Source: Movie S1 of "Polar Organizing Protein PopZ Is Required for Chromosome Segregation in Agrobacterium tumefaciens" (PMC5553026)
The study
The authors delete popZ in the rod-shaped bacterium A. tumefaciens and use live microscopy to ask what the protein does, comparing it with its relative in Caulobacter crescentus. Wild-type A. tumefaciens elongates by adding cell wall at a budding site that forms at the new pole, the end made by the latest division.

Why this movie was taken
It is part of the basic description of the deletion strain (ΔpopZ), in which the popZ coding sequence is replaced by a spectinomycin-resistance cassette. Live cells from a log-phase culture sit on a 1% agarose pad with ATGN medium at room temperature and are filmed with a 100× phase-contrast objective. It is a single grayscale panel with no fluorescent marker; cells look dark on a gray background. There are 14 frames. No clock or scale bar is visible in the frames supplied, and the frame interval is not known. The file number is one ahead of the movie number, so the identification rests on the order and the phase-only image.

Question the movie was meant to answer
How do individual cells without PopZ grow, change shape and divide over time?

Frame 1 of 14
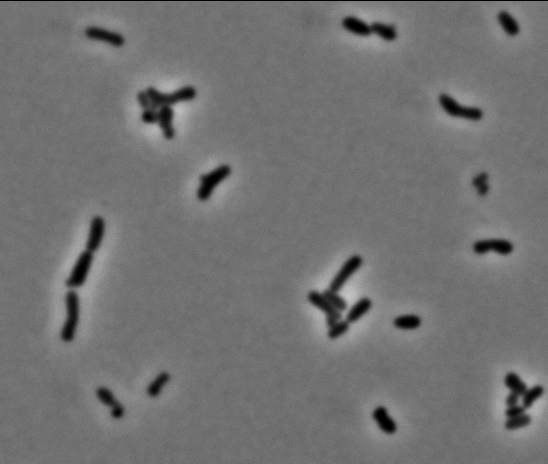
These *A. tumefaciens* cells lack PopZ, a scaffold protein that in the wild type gathers at the growing new pole. A normal rod extends from that pole, leaving most of the older wall inert, then constricts between the old compartment and the new one and splits. In *Caulobacter*, PopZ tethers the chromosome's centromere region to the pole; from other work, the Agrobacterium protein is also tied to chromosome segregation and to placing the division machinery. The movie asks whether cells without it can still confine growth to one pole, divide at the right place and produce viable daughters.

At the start the population is growing but uneven. Several rods are constricted or lie end to end as recently divided or still-joined siblings, so division is not abolished. Cell size varies widely: long rods sit near very short, almost round bodies, such as the stub at the end of one short rod, which suggests that some septa form too close to a pole. One rod carries a small bump on its flank, possibly an ectopic growth site or the start of a branch, and others are bent. The small, paler bodies in the clusters contain less light-retarding material, being thinner or less dense; they could be DNA-poor minicells, but phase contrast cannot show DNA.

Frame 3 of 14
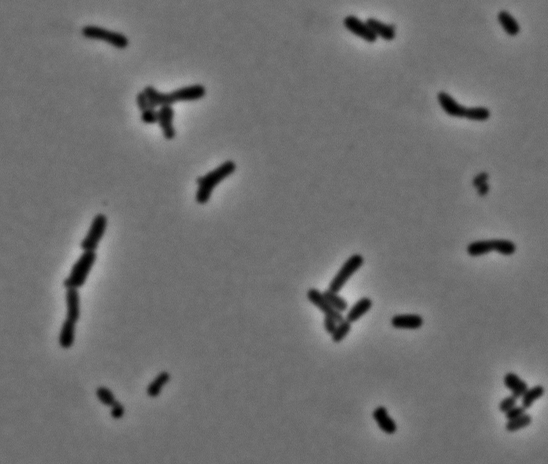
Growth is splitting the population in two: some cells lengthen steadily while others stand still on the same pad. The isolated rod beyond the upper cluster, the rod with the flank bump and the gently bent rod with a mid-cell waist all get longer, while the rod-plus-stub pair, the trio of tiny pale bodies and several short rods barely change. Since they share the medium, the difference probably lies within the cells; a body cut off without a chromosome could not sustain wall synthesis, but DNA is not visible here.

Division proceeds in the growing cells. The lowest cell of the chain and the sharply bent rod have both deepened a constriction, the latter nearer one end, giving unequal compartments. Siblings in the upper pair and at the chain's upper joint slip past each other, suggesting that they have separated and are pushed by elongation.

The flank bump hardly enlarges, so it is not yet an active branch. Without marked poles, the growing end cannot be assigned.

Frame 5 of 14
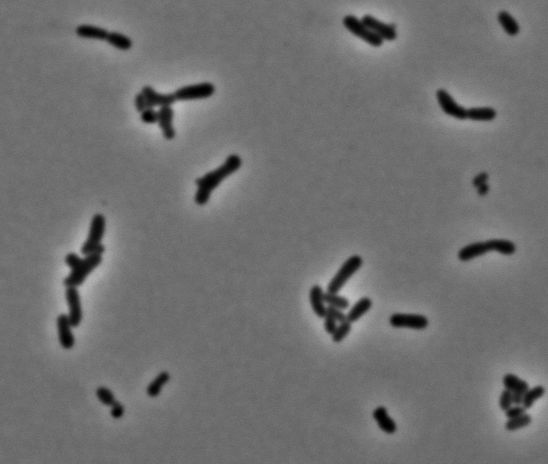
Division now catches up with growth: several cells complete or deepen septa without PopZ. The isolated rod near the upper cluster goes from nearly smooth to deeply constricted, cut at about 57% of its length, and the sharply bent rod pinches at a similar position. These are only moderately unequal, and mild inequality is not by itself evidence of a misplaced septum. The lowest chain cell swings beside its sibling, and a rod in the central cluster becomes two separately oriented pieces, suggesting that their last wall links gave way and the pushing siblings slipped past each other.

Polar growth is losing its single focus at the chain's upper joint. The top cell's inner end broadens and shows a tip on each side, probably an early split of the pole it made at its last division. The second cell abruptly shows a side arm on its flank, away from both ends, which then lengthens slightly. This may be a branch from a misplaced growth zone, but its sudden appearance also fits a small daughter hinging out from the stack.

In the rod with the flank bump, the far end extends and rounds into a knob above a narrowed neck while the bump stays static, so elongation appears concentrated toward that end. The stub pair and pale trio still do not grow.

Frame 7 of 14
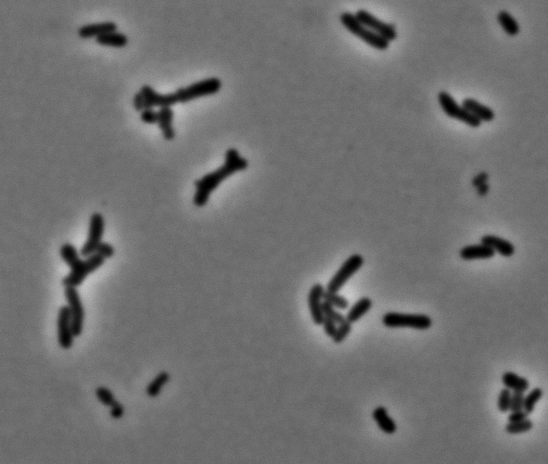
Growing poles now split in two. In the rod with the static flank bump, the terminal knob first broadens, then divides into two diverging lobes, making the cell Y-shaped. Its wall-building zone has probably spread across the tip and resolved into two sites, so without PopZ, growth can stay near a pole yet fail to remain a single focus. The chain's top cell does the same at its inner end: one tip becomes a rounded lobe, the other a thin taper pointing at the cell below. That end was made by division, so it would be expected to grow, but now it grows in two directions. The chain's second cell keeps extending its side arm, which looks continuous with the rod and strengthens the case for a branch, although an attached daughter remains possible.

Other cells divide more normally. The upper-left pair, the sharply bent rod and the mid-waisted rod all go from end-to-end to overlapping siblings. Their freshly made inner poles slide past each other, fitting continued new-pole growth, though slippage contributes. The lone rod beside the central cluster lengthens without a clear constriction.

The stub pair, pale trio and several short rods still do not grow, consistent with, but not proving, missing chromosomes.

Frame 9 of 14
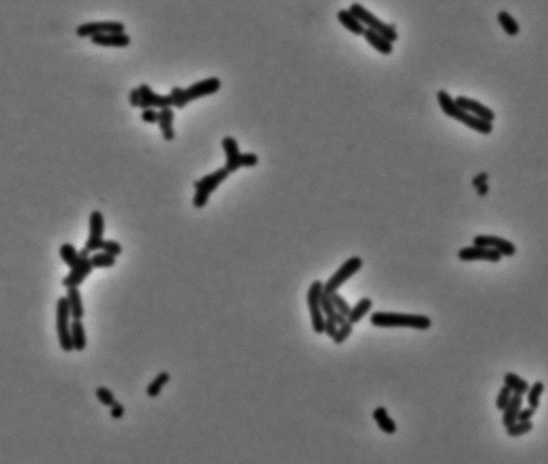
The two tips made by the earlier polar split are both active growth zones: in the Y-shaped cell, the lobes lengthen into distinct arms, nearly doubling the distance between their tips, while the old flank bump stays inert. The neck behind them thins and pales as a septum would, so this cell is starting to divide behind its branched pole. A second case may be starting in the cluster above it, where the long rod's inner end swells into a blunt, two-sided knob, although crowding hides the outline.

In the chain's second cell, a septum cuts off the rod's upper end, which swings away as a short cell. The side arm stays on the remainder, leaving it bent. The piece released is thus part of the original rod rather than the branch, and the arm's persistence makes a true branch more likely than a daughter that had merely hinged out.

Ordinary division continues, with one rod of the top pair and one of the chain's lowest pair splitting near the middle. The lone rod lengthens by about a fifth. Only its end facing the central cluster advances in this interval, which fits unipolar growth, but both ends had advanced earlier, so sliding of the whole cell keeps the growing end uncertain. The stub pair and pale trio remain arrested.

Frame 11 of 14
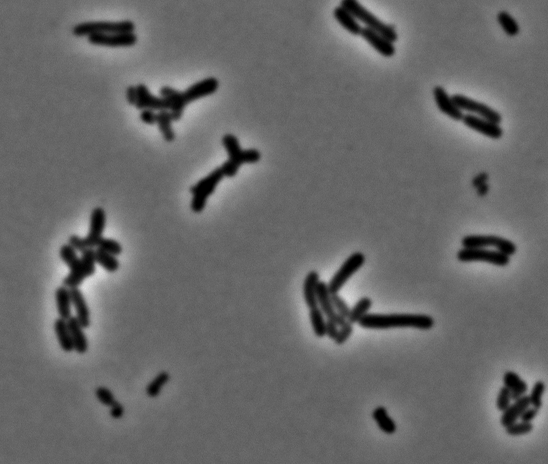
Growth in the Y-shaped cell switches from its split tips to its division site. The two arms stop lengthening just as the neck is at its thinnest, and wall then bulges out on the branched side of that neck. The septum has probably closed there, turning both faces of the cut into new poles; continuity across the joint cannot be excluded. In another study of ΔpopZ cells, split poles likewise stopped elongating at division and growth resumed at the division site (PMC5686542). The handover from old growth pole to new can thus survive although the pole itself splits.

Polar growth also breaks into several tips elsewhere. In the upper cluster, the long rod's inner knob resolves into two short, opposed arms, giving a T-shaped end and supporting the second case suspected earlier. The chain's top cell extends the thin taper of its split inner end into an arm opposite the rounded lobe, and its tip turns outward. The branched cell below swells and then sprouts a lobe at the end where its upper part was cut off, as a pole newly made by division would.

Near-middle divisions continue in the chain's lowest group, the central cluster's outer bent rod and the right-hand sibling pair. The lone rod still lengthens toward the central cluster without constricting, while the stub pair and pale trio remain arrested.

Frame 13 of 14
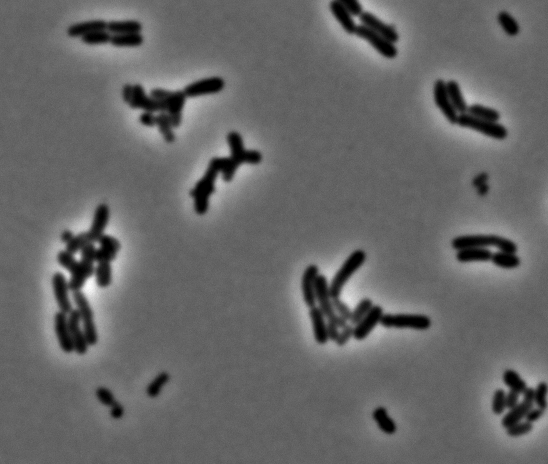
Division is now catching up even in misshapen cells, and some cuts fall just behind a branched pole. In the upper cluster, the T-ended rod pinches at the neck and its shaft swings outward, so the septum probably separates a straight cell from a multi-tipped sibling. In the chain's top cell, the arm grown from the thin taper forks at its tip, and one prong rounds off into a tiny body, a likely minicell from a septum placed too near a pole.

At the Y-shaped cell's neck, the bulge lengthens into a prong while a second limb forms the kinked bridge to the old rod. The arms stay the same length. This fits a new pole that has itself split into two growing tips, as described in other ΔpopZ cells that become X-shaped (PMC5686542), or two new poles growing past each other; the image cannot show whether the bridge is continuous. The old rod also widens around its static flank bump, and a second small bump appears on the opposite side, so growth may no longer be confined to poles there.

The lone rod, smooth until now, divides at about 42% of its length and its daughters pivot apart. One rod of the pair at the right edge divides with similar inequality. Both upper-left siblings divide near mid-cell at about the same time, showing well-coordinated cycles in some lineages. The arrested cells remain unchanged.

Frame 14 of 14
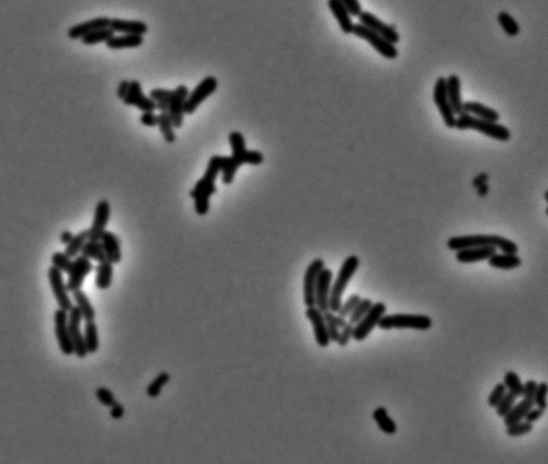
Separation now overtakes the misshapen lineages: in the upper cluster, the straight rod slides alongside its multi-tipped sibling, and a blunt tip shows where the neck had joined them. This supports a completed septum just behind the branched pole, which leaves one daughter rod-shaped and the other with the extra tips. The tiny body by the chain's top cell now looks detached, strengthening the minicell reading. In the Y-shaped cell, the arms remain arrested while the prong lengthens a little, so growth is still assigned to the neck rather than to the older tips; the bridge to the old rod stays unresolved. The opposed flank bumps persist.

Regular lineages continue: a long rod in the chain's lowest group splits, and the upper-left siblings slide past one another as they elongate. Even ordinary-looking daughters show trouble at fresh poles, with small knobs at the inner ends of one lone-rod daughter and one cell of the sharply bent rod's lineage. These may be widening growth zones before a split. The stub pair and pale trio never grew.

Across the movie, cells without PopZ still elongate and divide, and growth can still move to a new division site, but poles often split and a few septa fall near tips. Faulty coordination between chromosome segregation, polar growth and division may underlie this, though chromosomes are not visible here.

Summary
In wild-type *A. tumefaciens*, PopZ gathers at the growing pole, where growth must stay coordinated with chromosome segregation and division. Without it, growth and constriction persist but polar growth loses its single focus. The frame interval is unknown, so times are frame numbers.

From frame 1 the population is mixed: some rods elongate while several isolated short cells and tiny bodies stay unchanged through frame 14. From frame 4, growing rods divide and by frame 9 many siblings have slid alongside each other, consistent with growth from newly made poles. Poles split in the chain's top cell and in the rod with a flank bump by frame 7, and in the upper cluster by frame 11. The resulting Y-shaped cell's arms grow until about frame 9, then stop as its neck narrows, and new tips grow from the neck. By frame 14 the upper cluster's straight rod has separated from its multi-tipped sibling, and a tiny body beside the chain's top cell looks detached. Ordinary lineages keep dividing alongside. Faulty coordination between chromosomes, growth zone and septum may underlie this, but none of these is labelled.

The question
Individual ΔpopZ cells follow different courses. Some stay rod-shaped and divide; in seven measured divisions the larger daughter took 51 to 59% of the length, close to the 53 to 56% in four constrictions of normal-looking rods in a labelled companion film. Septum position in these ordinary divisions is therefore weak evidence of a defect. Some poles split and grow several arms (frames 4 to 11), cuts fall behind branched poles (frames 12 to 14), and a tiny body probably pinches from an arm (frames 11 to 14). Several isolated cells never grow, but size does not decide this: the lone rod was as short as they were in frame 1, yet it grew and divided.

The movie answers the descriptive question clearly for isolated cells but only partly for the population, because crowding hides cell boundaries. It does not show why these defects arise: it lacks a wild-type control, DNA label and division marker. Without a known frame interval, growth rates cannot be given.

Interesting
1. Most extra tips come from splitting of an active pole, and the Y-shaped cell's arms stop when its neck constricts. Growth then reappears at the neck, so the switch to a new pole survives, as reported for another ΔpopZ strain (PMC5686542). Two exceptions hint at growth on side wall: the second chain cell's flank arm (frame 4) and a second bump opposite the old one (frames 12 to 14). I am confident of the arrest of the arms, less so of the side-wall sites. Pulses of fluorescent D-amino acids, with a tagged FtsZ, would map the zones.

2. Arrested isolated cells stay dark and intact and match the lone rod's starting length, whereas pale bodies in the central cluster become paler by frame 14. In minimal medium ΔpopZ raises the number of cells without DNA (PMC9239152), so chromosome loss is plausible, but damage or dormancy would look the same; the paling may be loss of contents, or lifting by growing neighbours. Confidence is low. A DNA stain and a membrane-integrity dye would separate these.

3. Length at division varies: the lone rod grows to nearly three times its starting length before dividing at frame 12, about 25 to 45% longer than the six other rods measured at division. Delayed septation may await chromosome segregation. I am confident of the variation, but not its cause. Tracking labelled origins and FtsZ in lineages, beside wild type, would test it.

